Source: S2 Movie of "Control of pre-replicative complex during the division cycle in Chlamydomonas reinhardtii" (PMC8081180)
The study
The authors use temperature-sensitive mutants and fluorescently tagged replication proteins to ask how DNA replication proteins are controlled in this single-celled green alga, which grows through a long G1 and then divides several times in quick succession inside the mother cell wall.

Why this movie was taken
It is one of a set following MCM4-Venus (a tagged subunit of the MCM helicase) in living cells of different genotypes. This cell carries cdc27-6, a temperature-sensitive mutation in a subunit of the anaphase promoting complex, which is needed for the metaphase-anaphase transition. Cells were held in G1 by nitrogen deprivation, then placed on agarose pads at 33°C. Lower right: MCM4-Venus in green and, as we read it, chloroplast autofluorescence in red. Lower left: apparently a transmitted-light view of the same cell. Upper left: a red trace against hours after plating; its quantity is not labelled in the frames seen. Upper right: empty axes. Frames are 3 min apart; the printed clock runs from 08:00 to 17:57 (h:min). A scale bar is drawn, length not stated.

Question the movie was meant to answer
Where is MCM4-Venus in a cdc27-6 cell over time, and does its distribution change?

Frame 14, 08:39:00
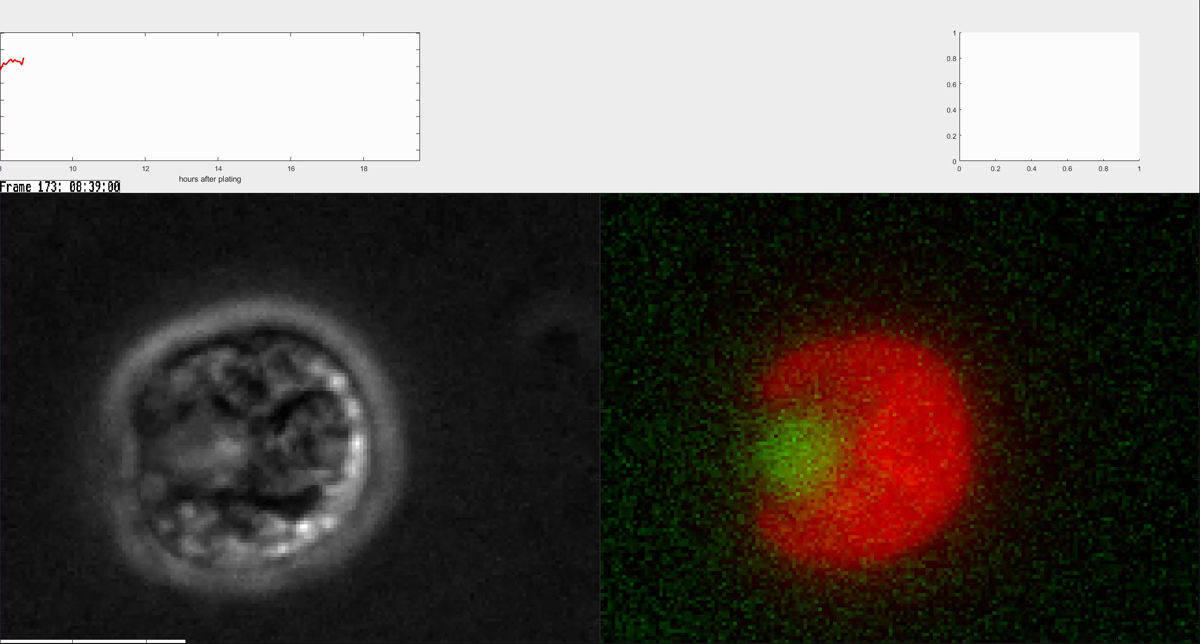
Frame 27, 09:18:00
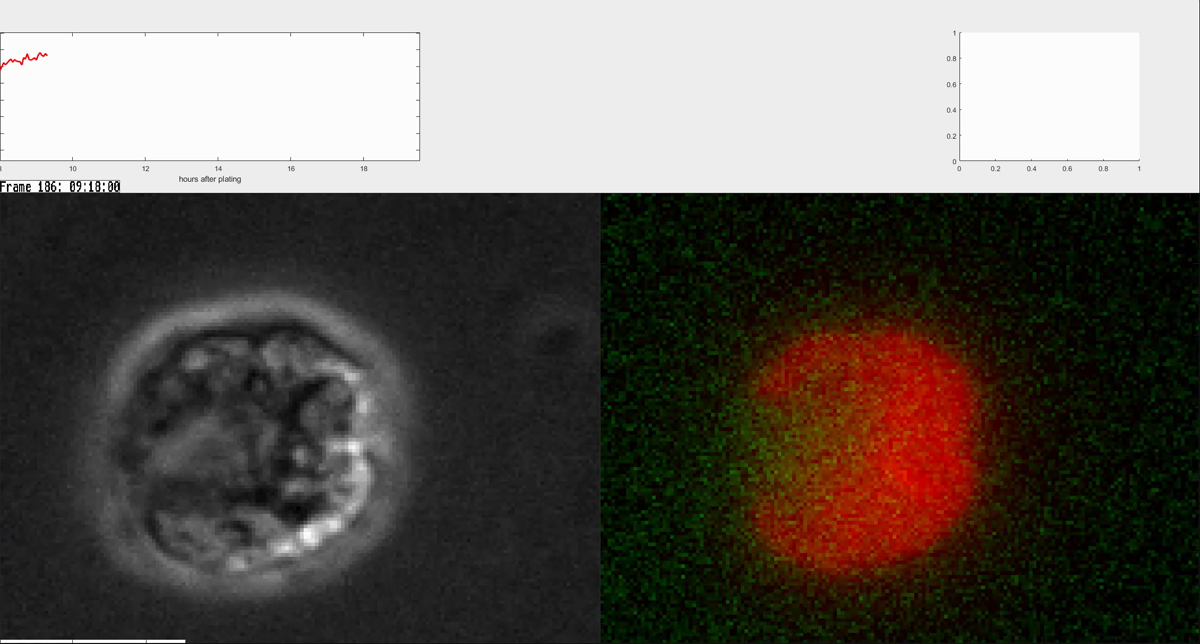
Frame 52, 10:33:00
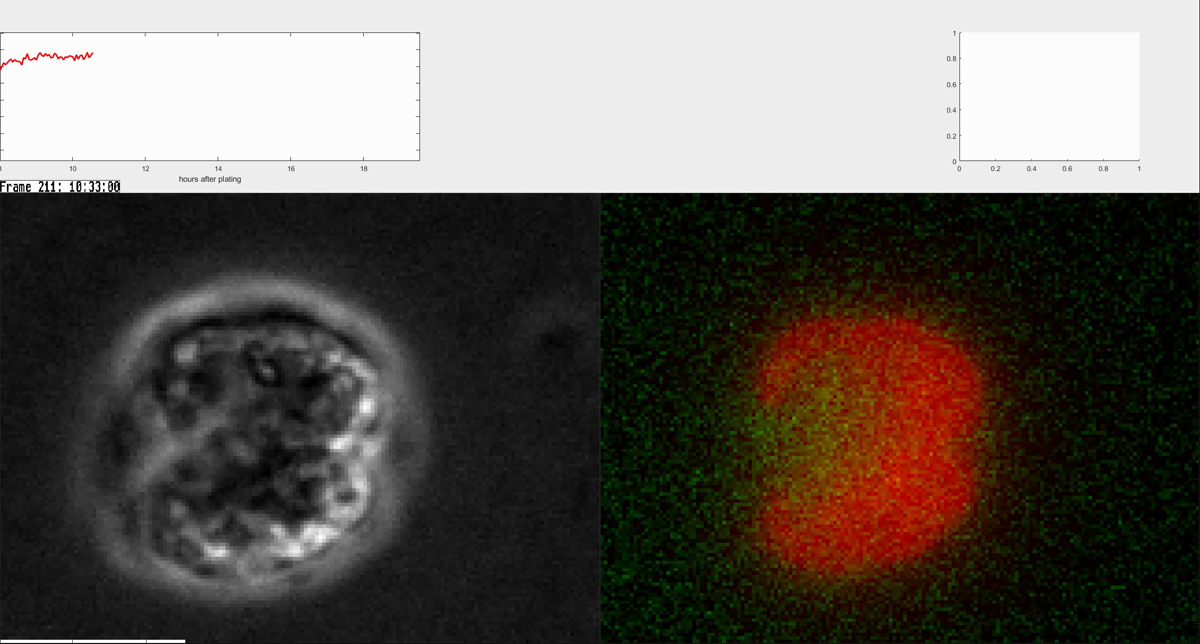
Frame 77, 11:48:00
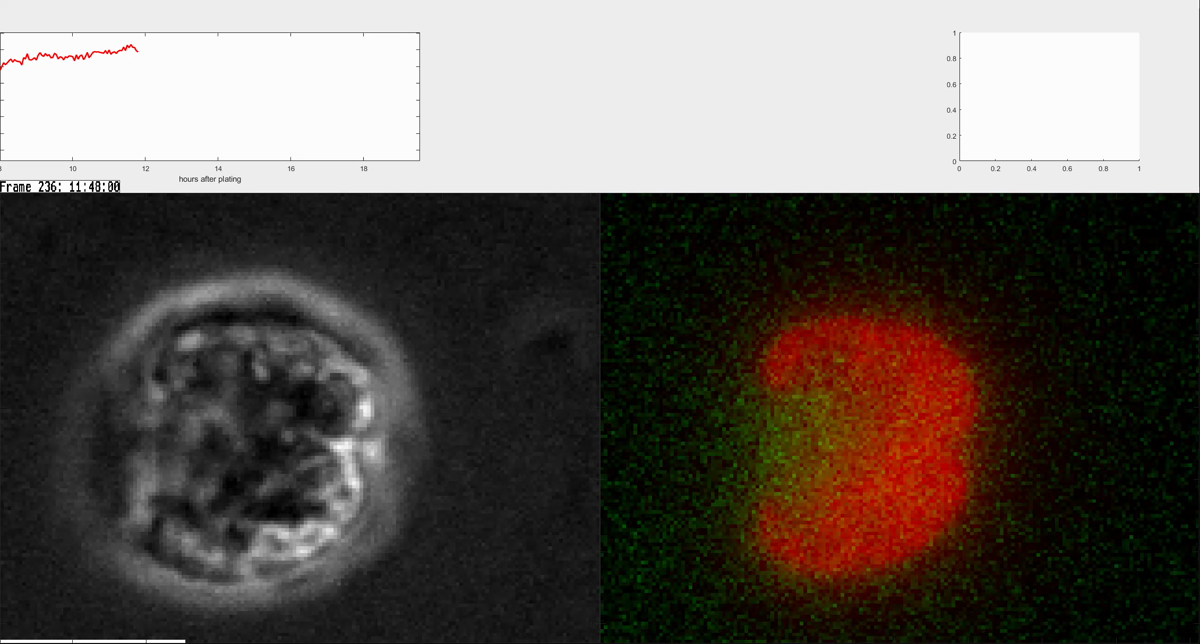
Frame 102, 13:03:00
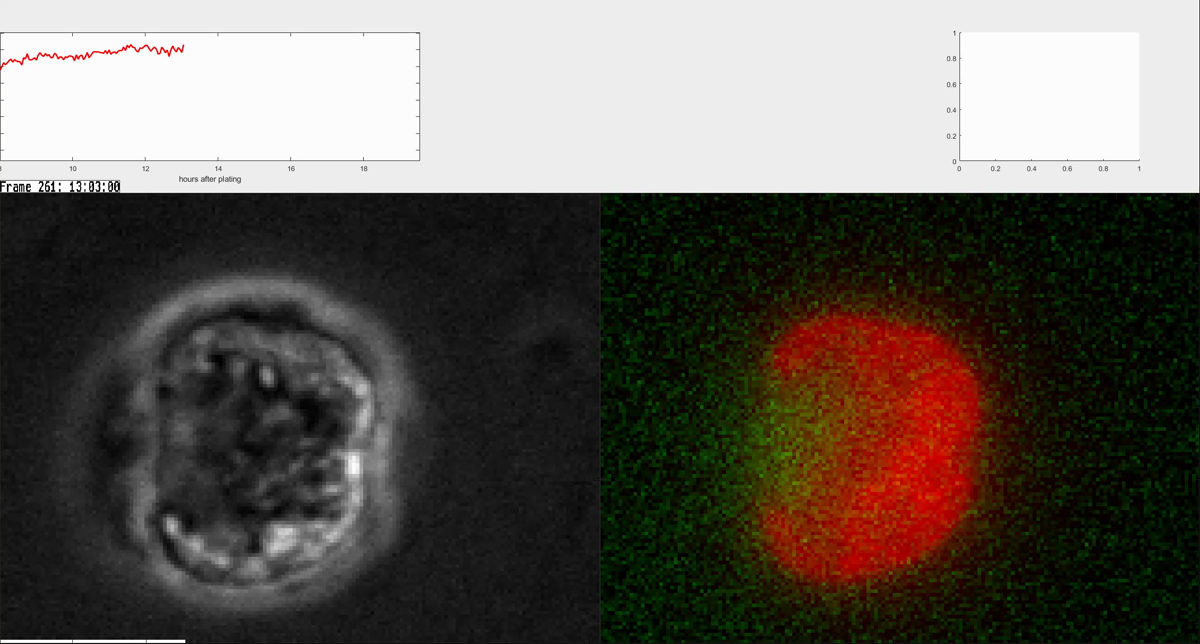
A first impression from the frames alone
Possible abortive surface invagination that regresses into a flat face. Seen: an oblique pale streak sharpens and reaches the nuclear-side edge by 10:33, pointing broadly toward the cleft opposite. At 10:48 that edge looks drawn in, with bright margins. By 11:06-11:24 the streak shortens and a straight face replaces the indentation. The notes rejected a furrow mainly because published cdc27-6 cells form none. The order of line, indented edge, then flattened edge would also fit a shallow ingression that starts and relaxes. Spindle region, a cytoplasmic strand between chloroplast lobes, or tilt remain possible. Inference: weak or local furrow initiation might occur without APC function but fail to be sustained.

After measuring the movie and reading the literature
Arrested alga edge dents, then slowly flattens
In one alga cell stuck before chromosome separation, the nucleus-side edge looked dented for about half an hour and then gradually flattened into a straight face; the cause is untested, and a failed attempt to divide is possible but not the likeliest reading.

The tests that would settle this, a membrane marker, tubulin or EB1, z-stacks and more cells, cannot be run on these files. What follows is one event in one cell.

The order described by the first reader is in the pixels. A pale oblong sits in the nuclear zone by frames 27-30, sharpens into an oblique line at frames 49-53 and meets the nuclear-side edge. Around frames 50-60 the edge has a V- or Y-shaped bright margin; from about frame 63 a near-vertical line dominates. Traced between two fixed points, the inward bow falls from 28 px at frame 50 to 14 at frame 70 and about 9 by frame 76-78. The fall is gradual, with no repeated frames and ordinary sharpness. The drawing-in is not shown: the bow was already 27 px at frame 46, when the trace follows the internal streak. The trace was not validated on a wild-type furrow.

Is it a failed cleavage? The evidence leans against. MCM4-Venus leaves the nucleus around frames 14-18, so the V margin comes more than an hour and a half later, whereas in wild type delocalisation lasts about 3 min and coincides with division. By eye, furrows in the two movies without an arrest mutation complete quickly, and the streak is about 40 degrees off the cleft direction. It lies between chloroplast lobes, where MCM4-Venus is brightest. PMC9448001 reports stable spindles and no furrow in cdc27-6.

My best guess is a change of protoplast shape inside the mother wall, with a concave surface between two lobes becoming a flat face. This too is untested. The dark zone outside the face gains contrast, but its trough moves outward and not monotonically, and after about frame 60 part of the face moves outward again; wall expansion fits as well as retraction. Slow tilt in a single plane also remains.

The rival survives at about 10-12%: cdkb1-1 and cycb1-5 cells, one movie each, form notches that later vanish, and APC-cyclin B double mutants are reported to make partial furrows. The only other cdc27-6 cell, S6, has a similar indented margin by eye, but the measurement failed there, so repetition is not established.

The source paper does not mention the event in the passages searched. Fig 6D samples every two hours and steps over it, while showing the later flat face.

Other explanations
(1) Abortive furrow, real ingression that starts and relaxes (about 12%). FOR: order of line, V margin and flat face, with a measured relaxation; notches that later disappear in cdkb1-1 and cycb1-5, 2 of 2 movies; apc;cycb1-5 double mutants reported to make a partial furrow. AGAINST: cdc27-6 and cdc20-1 cells imaged with EB1 show stable spindles, no furrow and no EB1 line across the spindle; long delay; streak off the cleft direction; relaxation over about 80 min against furrows seen by eye to cross the wild-type cell in a few frames. The test it needs (membrane marker) is absent.
(2) Slow rotation, tilt or focus change bringing a fixed interlobe groove into and out of the plane (about 28%). FOR: single plane; f58 shift; the streak fades without any other change of state. AGAINST: lobes and right cleft stay recognisable.
(3) The streak is the persistent metaphase spindle (about 35% for the streak alone; compatible with the best guess or rival 2, so not in the sum). FOR: spindles last hours in cdc27-6. AGAINST: no tubulin here, and the streak fades while the arrest continues.
(4) Other or unresolved (about 10%).

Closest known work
PMC9448001 (opened) is nearest. Same: cdc27-6 at restrictive temperature, 3-min live imaging. It reports pole splitting, a spindle lasting many hours, no cleavage furrow and no EB1 line across the spindle; an initial 'notch' in cycb1 mutants; and, citing earlier work, an aberrant partial furrow in apc;cycb1-5 double mutants. Left as new: only a transient V-shaped margin that flattens in one cdc27-6 cell, which the passages read do not mention. I did not view its figures or videos, so the event could be visible there.
PMC8081180 (source, opened): its S3 and S4 movies show notches that later vanish in other genotypes.
Its cited earlier mutant papers (refs 28, 29, 57 of PMC9448001) did not turn up in the searches and were not read.

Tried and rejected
The red-channel cleft locator ended at its search limit and was discarded; alignment is by eye. The path depth failed in S6, where the path left the margin, and it was not validated on a wild-type furrow. The line filter locked onto other structures before f27 and at some later frames. Inner-peak positions in the trough measurement were unstable. One script failed on a missing module. Repeated frames and global defocus were rejected. My first draft said the outer gap widened 'steadily' and favoured retraction at 65%; the trough is not monotonic and moves outward, so I narrowed this to an unspecified shape change at about 50%.

